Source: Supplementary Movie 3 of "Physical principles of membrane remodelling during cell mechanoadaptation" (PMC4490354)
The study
The authors change the spread area of adherent cells (with a device that stretches the elastic sheet they sit on) or their volume (by changing medium osmolarity), and film how the cell membrane responds.

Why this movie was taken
It is part of the basic description of the two perturbations. Mouse embryonic fibroblasts on fibronectin-coated silicone (PDMS) express the membrane marker pEYFP-mem, shown in grey. Top: one cell before, during and after 3 min of 6% equibiaxial strain. Bottom: another cell before, during and after 3 min in 50% hypo-osmotic medium (diluted with de-ionized water), then back in iso-osmotic medium. Labels give the current condition; the printed clock runs from 1 to 10 min over 41 frames. Insets enlarge the white squares. Scale bar 20 µm. Brightness is not corrected for photobleaching, and re-centring and refocusing around stretch steps adds further fading.

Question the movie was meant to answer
Does the cell membrane change in appearance when stretch or hypo-osmotic medium is applied and then removed, and if so where, in what form and for how long?

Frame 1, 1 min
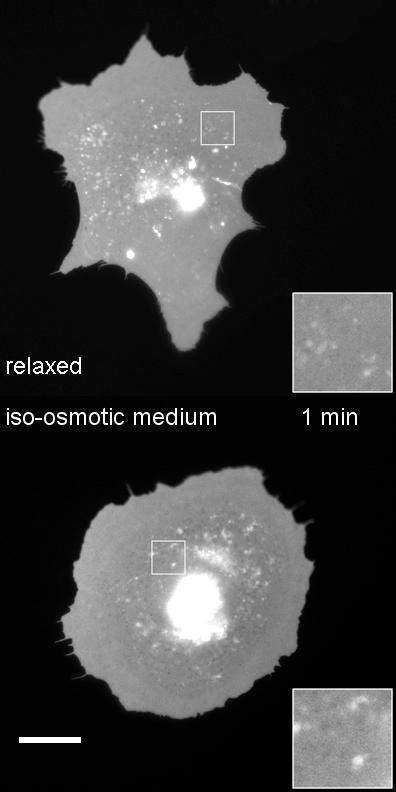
These two fibroblasts are at rest, each holding a plasma membrane fitted to its current footprint and volume. The bilayer is fluid but barely extensible, tolerating only a few percent area strain before it ruptures. It is tethered to an actin cortex and, through integrin adhesions, to fibronectin on the silicone. Cells therefore buffer area changes with folds, ruffles, caveolae and vesicle traffic. A 6% equibiaxial stretch adds about 12% to the adherent area, while halving osmolarity draws water in and swells the cell; removing either should leave membrane or fluid to be accommodated. The experiment asks where that excess goes.

The pEYFP-mem signal is nearly even across both thin, spread lamellae, suggesting a membrane without large folds or invaginations at this resolution. Concave edges between pointed corners in the upper cell suggest contractile tension carried between adhesions, whereas the lower cell is spread more radially; both bear fine spikes, probably filopodia or retraction fibres. The saturated mass near each cell centre is probably Golgi and recycling membrane, since lipid-anchored probes also label these, and the scattered puncta are probably endosomes or other carriers. Puncta already appear in both insets, so any response must be distinguished from this baseline.

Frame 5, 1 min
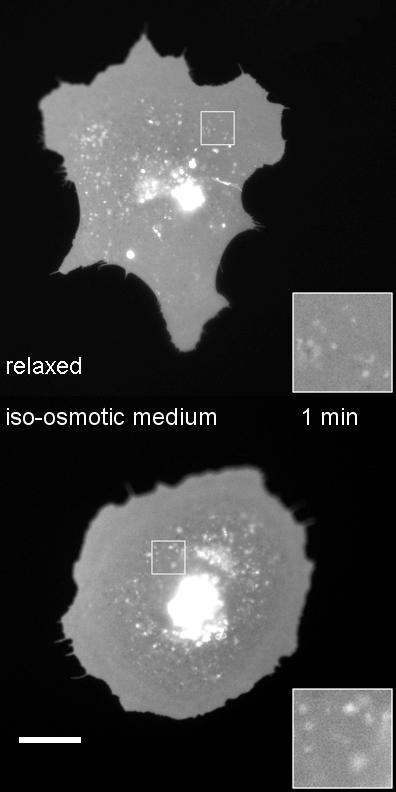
Both fibroblasts remain at rest: neither outline advances or retracts, and the lamellar pEYFP-mem signal stays smooth, with no new folds or invaginations. Adhesion, cortical tension and membrane supply therefore look balanced on this timescale, giving a stable reference for the coming perturbations. Puncta in the upper cell's inset shift and dim slightly but keep roughly the same arrangement, which fits slow-moving or tethered endosomes more than a burst of membrane uptake.

In the lower cell, puncta around the central mass abruptly sharpen while the thin edge and its spikes blur, so the extra spots are best read as a higher focal plane, not newly formed vesicles. The shift does suggest that many of these compartments sit above the basal membrane, in the thicker perinuclear cytoplasm, supporting their identity as internal carriers. Spots that appear later in this region should be judged against this focus effect.

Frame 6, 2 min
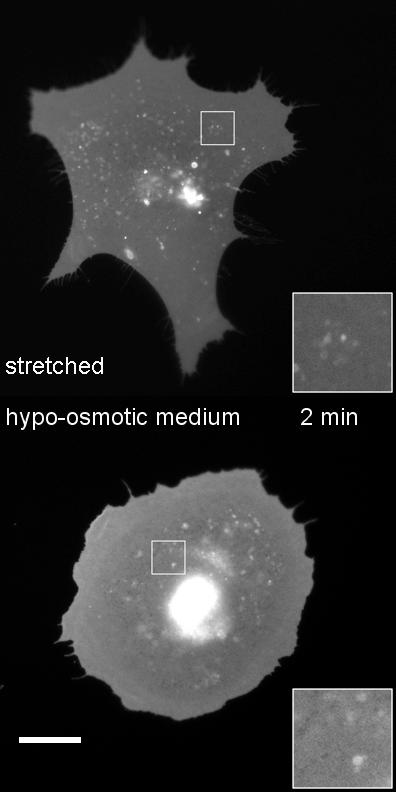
Both perturbations are now on, and neither fills the lamella with folds or invaginations, as expected when load draws on spare membrane instead of creating excess. The stretched fibroblast is carried outward where it adheres: its tip-to-tip length grows by about 6%, matching the applied strain. Yet its footprint gains less than 1%, because the free edges between corners withdraw inward and leave fine fibres, probably retraction fibres still attached to fibronectin. Higher cortical and membrane tension between anchored corners could explain this, so the cell needs far less new surface than the nominal 12%. Flattening of small folds or caveolae may supply membrane, but this is below the resolution here. The overall dimming is mainly bleaching and refocusing.

The hypo-osmotic cell keeps its outline, so any swelling probably goes into height, with adhesions holding the footprint. It does gain one small structure: along one stretch of margin the rim brightens and a faint parallel ridge appears just inside it, absent while at rest. This is probably a ruffle or edge fold raised by the medium change or early swelling. Its perinuclear puncta soften as the sharp margin returns, so that change is mostly focus.

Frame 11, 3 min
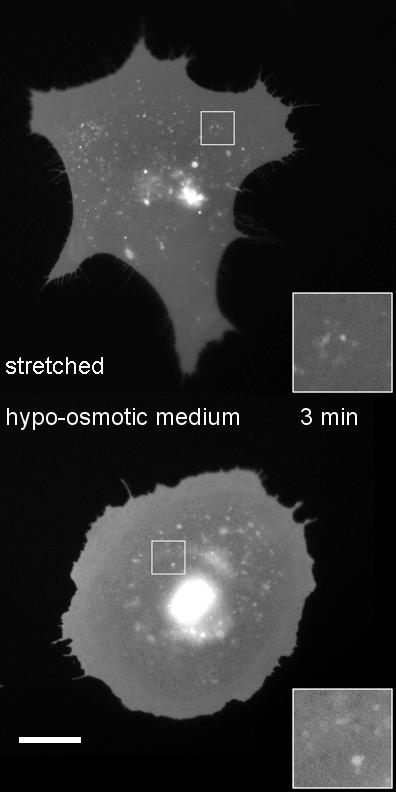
Both fibroblasts are holding their new mechanical state, with little visible membrane reorganisation while the load stays on. The stretched cell keeps its corners, inward-bowed edges and trailing fibres, and its footprint is constant to within a fraction of a percent, so its adhesions carry the sustained strain without slipping or tearing. Its puncta keep nearly the same arrangement, giving no sign of a wave of vesicle fusion or uptake, though carriers or caveolae below the resolution could still be supplying membrane.

The hypo-osmotic cell also keeps its footprint, and its lamella stays smooth. The faint ridge just inside one margin fades early in the interval, and the same stretch of edge turns from smooth to finely toothed. A small ruffle is probably flattening as swelling takes up slack while the edge draws back slightly between anchored points, although ruffles also come and go at rest in other cells. Around the central mass, puncta shift and some resolve more clearly along its lower border, probably through organelle movement plus a small focus change. In other cells, swelling peaks within minutes and volume regulation follows, but this top view cannot report height.

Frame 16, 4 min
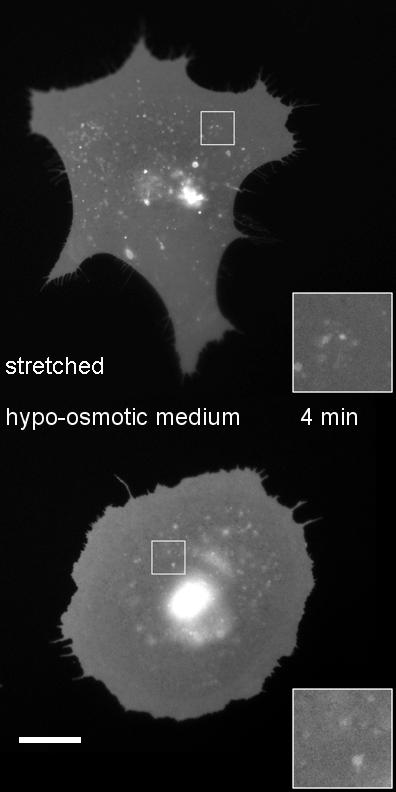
Both fibroblasts continue to hold their loaded state, and the pEYFP-mem signal in each lamella stays smooth, with no new folds or invaginations. The stretched cell's anchored corners, inward-bowed edges, trailing fibres and puncta stay in place as the 4 min clock begins. After that its panel only replays earlier images, so it carries no new information about the later part of this interval. Up to that point, any extra membrane supply is either finished, or continuing too gradually or finely to see here.

The hypo-osmotic cell also keeps its footprint. Puncta along the lower border of its central mass stay in a row for most of the interval, then blur together, most likely through a small focus change and not vesicle fusion. One thin process at its margin bends and lengthens from about 6 to 9 µm, suggesting ordinary filopodial movement. Other cells begin releasing ions and water within minutes of swelling; if this one is doing so, it would enter the iso-osmotic step with less solute and could shrink below its starting volume.

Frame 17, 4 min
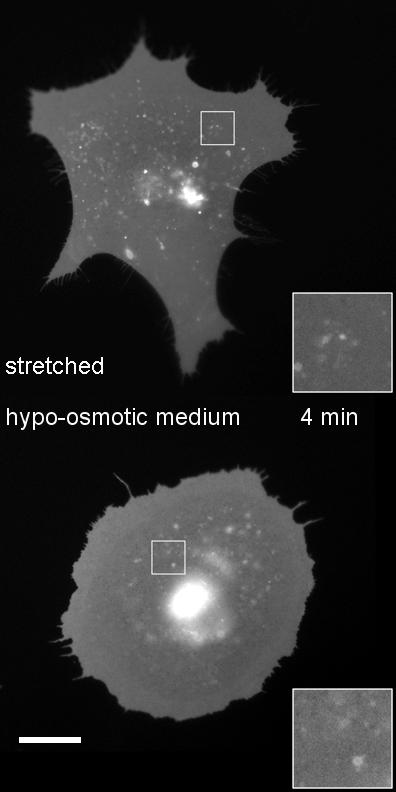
The swollen fibroblast continues its ordinary internal traffic under hypo-osmotic load, while its plasma membrane shows no new response. Its outline and marginal spikes hold, and the pEYFP-mem signal in the lamella stays smooth. Around the central mass, several small puncta change position or fade while others sharpen. In the inset, the brightest spot stays nearly in place as its neighbour dims. This mixed behaviour fits some carriers being moved, probably along microtubules, or drifting through the focal plane while others are tethered. A coordinated round of endocytosis or exocytosis should change the population more uniformly, although vesicles below the resolution would be missed.

The stretched cell is shown by the same exposure again, so it adds no evidence of stability; its last new image, at the start of the 4 min clock, was smooth. Late in the load, then, neither cell has shown a lamella full of stored excess membrane. Any folds or invaginations that appear after release can be compared against this smooth state.

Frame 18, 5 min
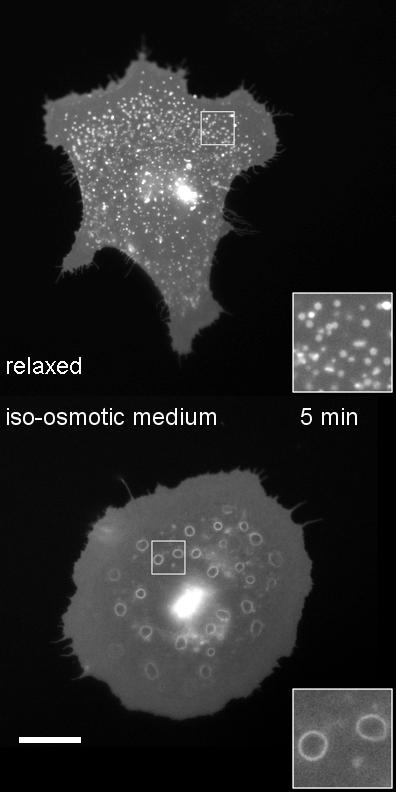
Unloading leaves both fibroblasts with surplus membrane, which each packs into a different shape. As the silicone shortens, the stretched cell's footprint drops by about 17%, more than the roughly 11% expected from elastic recoil and well below its pre-stretch area. Its corners are carried inward and its edges pull back further, leaving fibres behind. Nearly 500 pEYFP-mem puncta, about 0.7 µm wide and so close to the resolution limit, appear across the body, largely sparing the outermost corners. They far outnumber the earlier carriers, so focus alone cannot explain them. The bilayer can barely compress, so it probably buckles into small invaginations too abruptly, within one frame of about 15 s, for endocytosis to be the main route. An ATP-depleted cell in a companion movie forms them too, as passive buckling should. This view cannot show whether they remain open to the surface.

The hypo-osmotic cell nearly keeps its footprint but forms about 25 rings, 2–5 µm across, around its central mass, none within about 12 µm of the edge. Bright rims around dim interiors suggest membrane walls enclosing fluid. Water expelled as the cell shrinks is probably trapped between the basal membrane and impermeable silicone, pushing the membrane up into domes, as the authors describe for vacuole-like dilations. A cell on water-permeable gel in a companion movie formed no rings after the same shock, which favours this over internal vacuoles without excluding them here.

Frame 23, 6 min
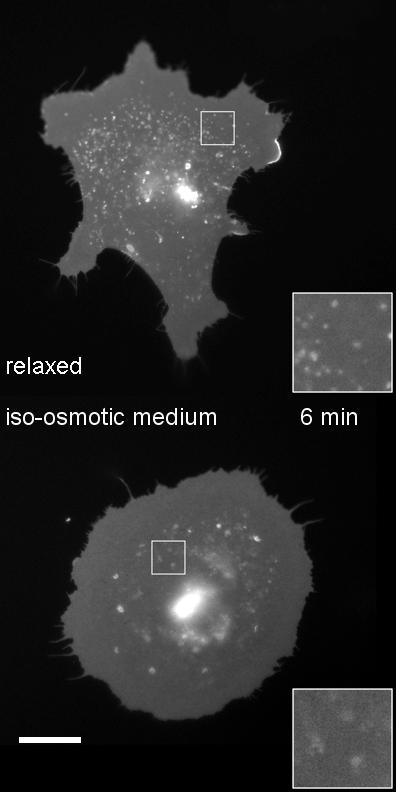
Both fibroblasts are clearing their surplus membrane within about a minute. In the stretched-and-released cell, the puncta dim and vanish largely in place: about half of the excess is gone in 45 s and roughly two thirds by 75 s, fastest in the lower arm and slowest on the side away from the box. Bleaching alone would not clear some regions ahead of others, and mass endocytosis should leave moving carriers, so most invaginations are probably flattening back into the surface. The authors report this resorption as active, and in a companion movie the puncta of an ATP-depleted cell persist.

The cell also re-spreads as it clears them, its footprint growing about 9% and its tip-to-tip length returning to the resting value, so some surplus is probably reused at the edge. Late in the interval, one corner pushes outward with a bright crescent at its rim, and a lobe advances over the side retraction fibres. These are probably actin-driven ruffling and protrusion, perhaps helped by low membrane tension.

In the osmotically treated cell, nearly all rings lose their dark centres within about a minute at their original sites, leaving faint patches or small bright spots while the outline holds. This fits domes over trapped water emptying and settling onto the substrate. In an ATP-depleted companion cell, rings also collapse to spots but the spots linger, so emptying may be largely passive and the final flattening active.

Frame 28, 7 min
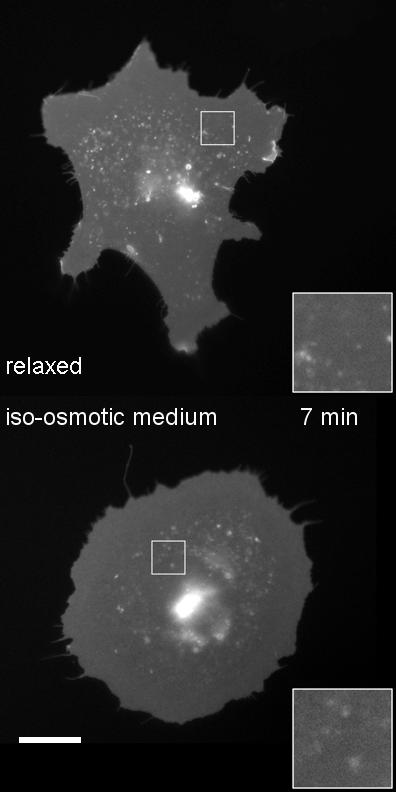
The released fibroblast is still resorbing its surplus membrane while its corners become more active. The remaining invaginations dim mostly in place: those in the boxed lamella are nearly gone, but many persist in the cell's middle and on the opposite side. The slower inner population may be deeper or less accessible to the cortical actin thought to flatten it, and some spots are probably baseline endosomes. Re-spreading has almost stopped, with the footprint levelling about 9% below its pre-stretch value.

At the first active corner, the bright crescent folds back from the rim and breaks up, as expected of an actin-driven ruffle carried rearward. The neighbouring lobe extends into a blunt, smooth protrusion. Within about half a minute, bright rims or folds then appear at most of the other corners: the lower tip, the lower corner away from the box, the upper corner above it and the upper margin near the box. This near-simultaneous spread suggests a cell-wide cue. Low membrane tension after release is a plausible one, since tension limits actin assembly in neutrophils (PMC4900667), but tension is not measured here.

In the osmotically treated cell, the remnants at former dome sites fade further without rings re-forming, so its recovery looks nearly complete. One thin marginal process lengthens to about 17 µm, partly because its blurred outer part comes into focus, while the footprint holds.

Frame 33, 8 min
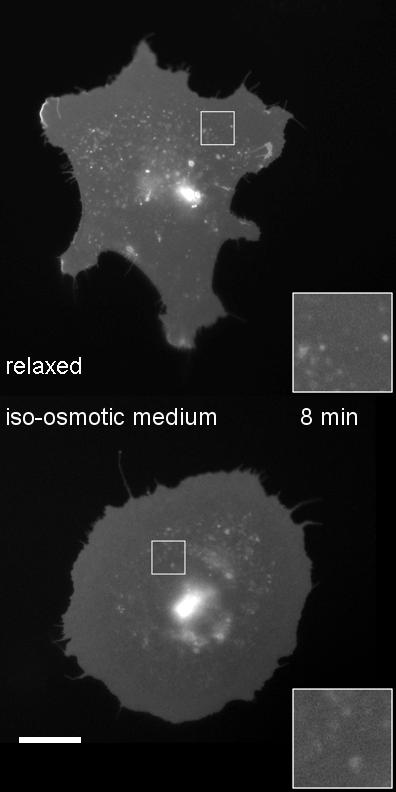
The released fibroblast has moved from rapid resorption to a slow tail, while its corners keep ruffling. Spots in its middle and on the side away from the box dim only modestly, mostly in place. The few in the boxed lamella no longer decline: some shift or sharpen, and one at its margin brightens. That behaviour fits endosomes or other carriers better than leftover invaginations, so what remains is probably a mix approaching the pre-stretch baseline.

At the first active corner, the folded ruffle travels inward and thins, trailing fine strands toward the cell body and leaving a smoother margin ahead of it. The opposite upper corner gains a strong pEYFP-mem crescent as its rim pushes slightly outward, with a second arc behind it. This is probably folded membrane over an actin-driven ruffle. The footprint does not grow, so this activity recycles the edge instead of spreading the cell further. Different corners peaking at different times suggests local actin control acting on top of any cell-wide drop in tension.

The osmotically treated cell forms no new domes, and its remnants fade slightly, partly through bleaching. Its long marginal process swings from a fixed base, as a flexible filopodium or retraction fibre would.

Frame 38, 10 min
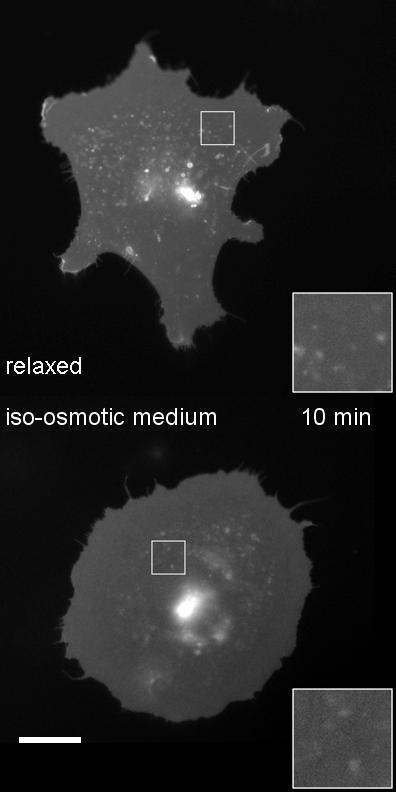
Both fibroblasts are now close to a steady state, with ordinary edge and carrier dynamics replacing the response to unloading. In the released cell, spots in the middle and on the side away from the box keep their arrangement and barely dim, and a few bright ones near the central mass and lower flank look like small rings. The clearest ring, beside the central mass, was already there during stretch, so it is an internal vesicle such as an endosome or macropinosome more probably than a product of release. Some slow invaginations may still persist among the rest.

Its corners still ruffle in turn: the strong pEYFP-mem crescent at the upper corner thins and breaks up as its folded membrane disperses, while the rim of the lower corner on the same side brightens and a small bright fold appears at the upper tip. Thin straight strands cross the lamella behind the first active corner, possibly membrane tubules or fine folds. The side lobe edges outward, but the footprint as a whole does not grow. Ruffling thus outlasts most of the resorption, favouring continuing actin activity over release of surplus membrane.

The osmotically treated cell forms no new domes; a bright body outside the cell drifts to its edge and becomes the late hazy patch over its lamella, so that patch is extracellular material. Its long marginal process bends and blurs from the tip down, leaving only its base sharp. It is probably lifting out of the focal plane, though retraction may contribute.

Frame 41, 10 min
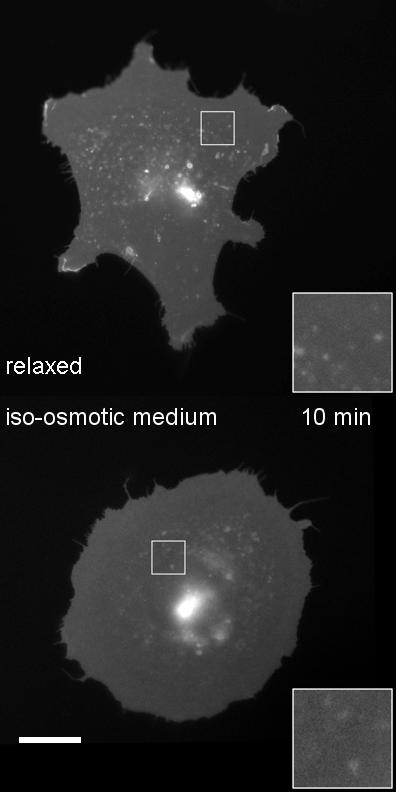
The released fibroblast has returned to a largely smooth surface, with no new wave of invaginations. Its remaining spots keep their arrangement and brightness, and the ring beside the central mass persists. This plateau supports reading most of the remainder as internal compartments, although a few slow invaginations cannot be excluded. At the corner nearest the box, a hook-shaped fold of pEYFP-mem shortens into a compact patch while the rim ahead of it brightens, and a bright arc grows along the margin just above. This probably reflects one ruffle collapsing rearward as actin builds others. The lower corner on the opposite side keeps its bright rim, so edge activity continues without the surplus. The footprint stays about 9% below its pre-stretch area, so smoothing the membrane did not require regaining the original spread.

In the osmotically treated cell, the hazy lamellar patch disappears at once, together with a faint spot outside the cell, as drifting material should. Its footprint and former dome sites are quiet in that image, which is then repeated to the end, so its last half minute is not documented. In these two cells, unloading remodelled the membrane visibly but transiently, whereas loading left only a brief marginal ridge in the swollen cell.

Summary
A fibroblast's bilayer can barely stretch or compress, so changes in footprint or volume must be met by spare membrane, folding or traffic. Until about 1 min, both cells held smooth lamellae with scattered carriers. Under load (about 2–4 min), the stretched cell lengthened tip to tip by about 6% with the silicone, but its free edges bowed inward and its footprint gained under 1%. The swollen cell kept its footprint and briefly raised one faint ridge at its margin. Neither lamella filled with folds.

Unloading, seen by 5 min, created surplus. The stretched cell's footprint fell about 17%, below its starting area, and it filled with nearly 500 small pEYFP-mem puncta, probably buckled invaginations. The osmotic cell formed about 25 rings, 2–5 µm across, consistent with domes over water trapped against impermeable silicone. The rings collapsed at their original sites within about a minute, and their remnants were faint by 7 min. About half the excess puncta were gone in 45 s and most within two minutes, followed by a slow tail, while the cell regained about half its lost footprint. Resorption is active according to the authors, and puncta persist in their ATP-depleted cell. By 10 min both surfaces were largely smooth, while ruffling continued at the stretched cell's corners.

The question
Yes, the membrane changes, chiefly when load is removed. At 3 min neither lamella carries new structures, though membrane supply below the resolution would be missed. At 5 min, stretch release gives puncta about 1 µm or less over most of the cell body, sparing the outer corners; return to iso-osmotic medium gives larger rings around the central mass, at least 12 µm from the edge. At 7 min the rings have become faint remnants and the boxed puncta are nearly gone; 10 min shows a plateau. The answer is clear for form, place and approximate duration, but partial for mechanism: there is one cell per treatment, no height view, and bleaching and baseline endosomes obscure the end of recovery. Repeated images also leave the end of the stretch and the last half minute of the osmotic cell unrecorded.

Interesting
1. Puncta spare the outermost corners and rings spare the peripheral lamella (5 min). Tighter membrane–cortex attachment or dense adhesions there could resist buckling or water pooling. The pattern is clear here, its cause a guess; in the ATP-depleted companion cell puncta do not thin out toward the margin, hinting that an active cortex matters. Imaging actin, ezrin and paxillin, then weakening ezrin linkage, would test it.

2. Ruffles start at one corner about a minute after stretch release, reach most corners by 7 min and outlast most resorption (6–10 min). None was seen at rest or under stretch, and two other untreated cells stretched on silicone in companion movies also brightened at their rims only after release. Low tension may start them, since tension limits actin assembly in neutrophils (PMC4900667), with local Rac activity sustaining them. The link to release is fairly strong, the mechanism a guess. Unstretched controls, tether-pulling and a Rac sensor would help.

3. A bright linear fold beside a concave edge at 1 min loses about half its contrast under stretch (2–4 min), when it runs on past the withdrawn edge as a thin fibre. It is bright again in the first image after release (5 min), then slowly fades. It could be a reusable membrane reserve, flattened by tension and pinned along a substrate-attached fibre. Confidence is moderate for the reversal and low for the cause, because focus also changed. Repeated stretch with confocal height imaging and a cytosolic reference dye would test it.

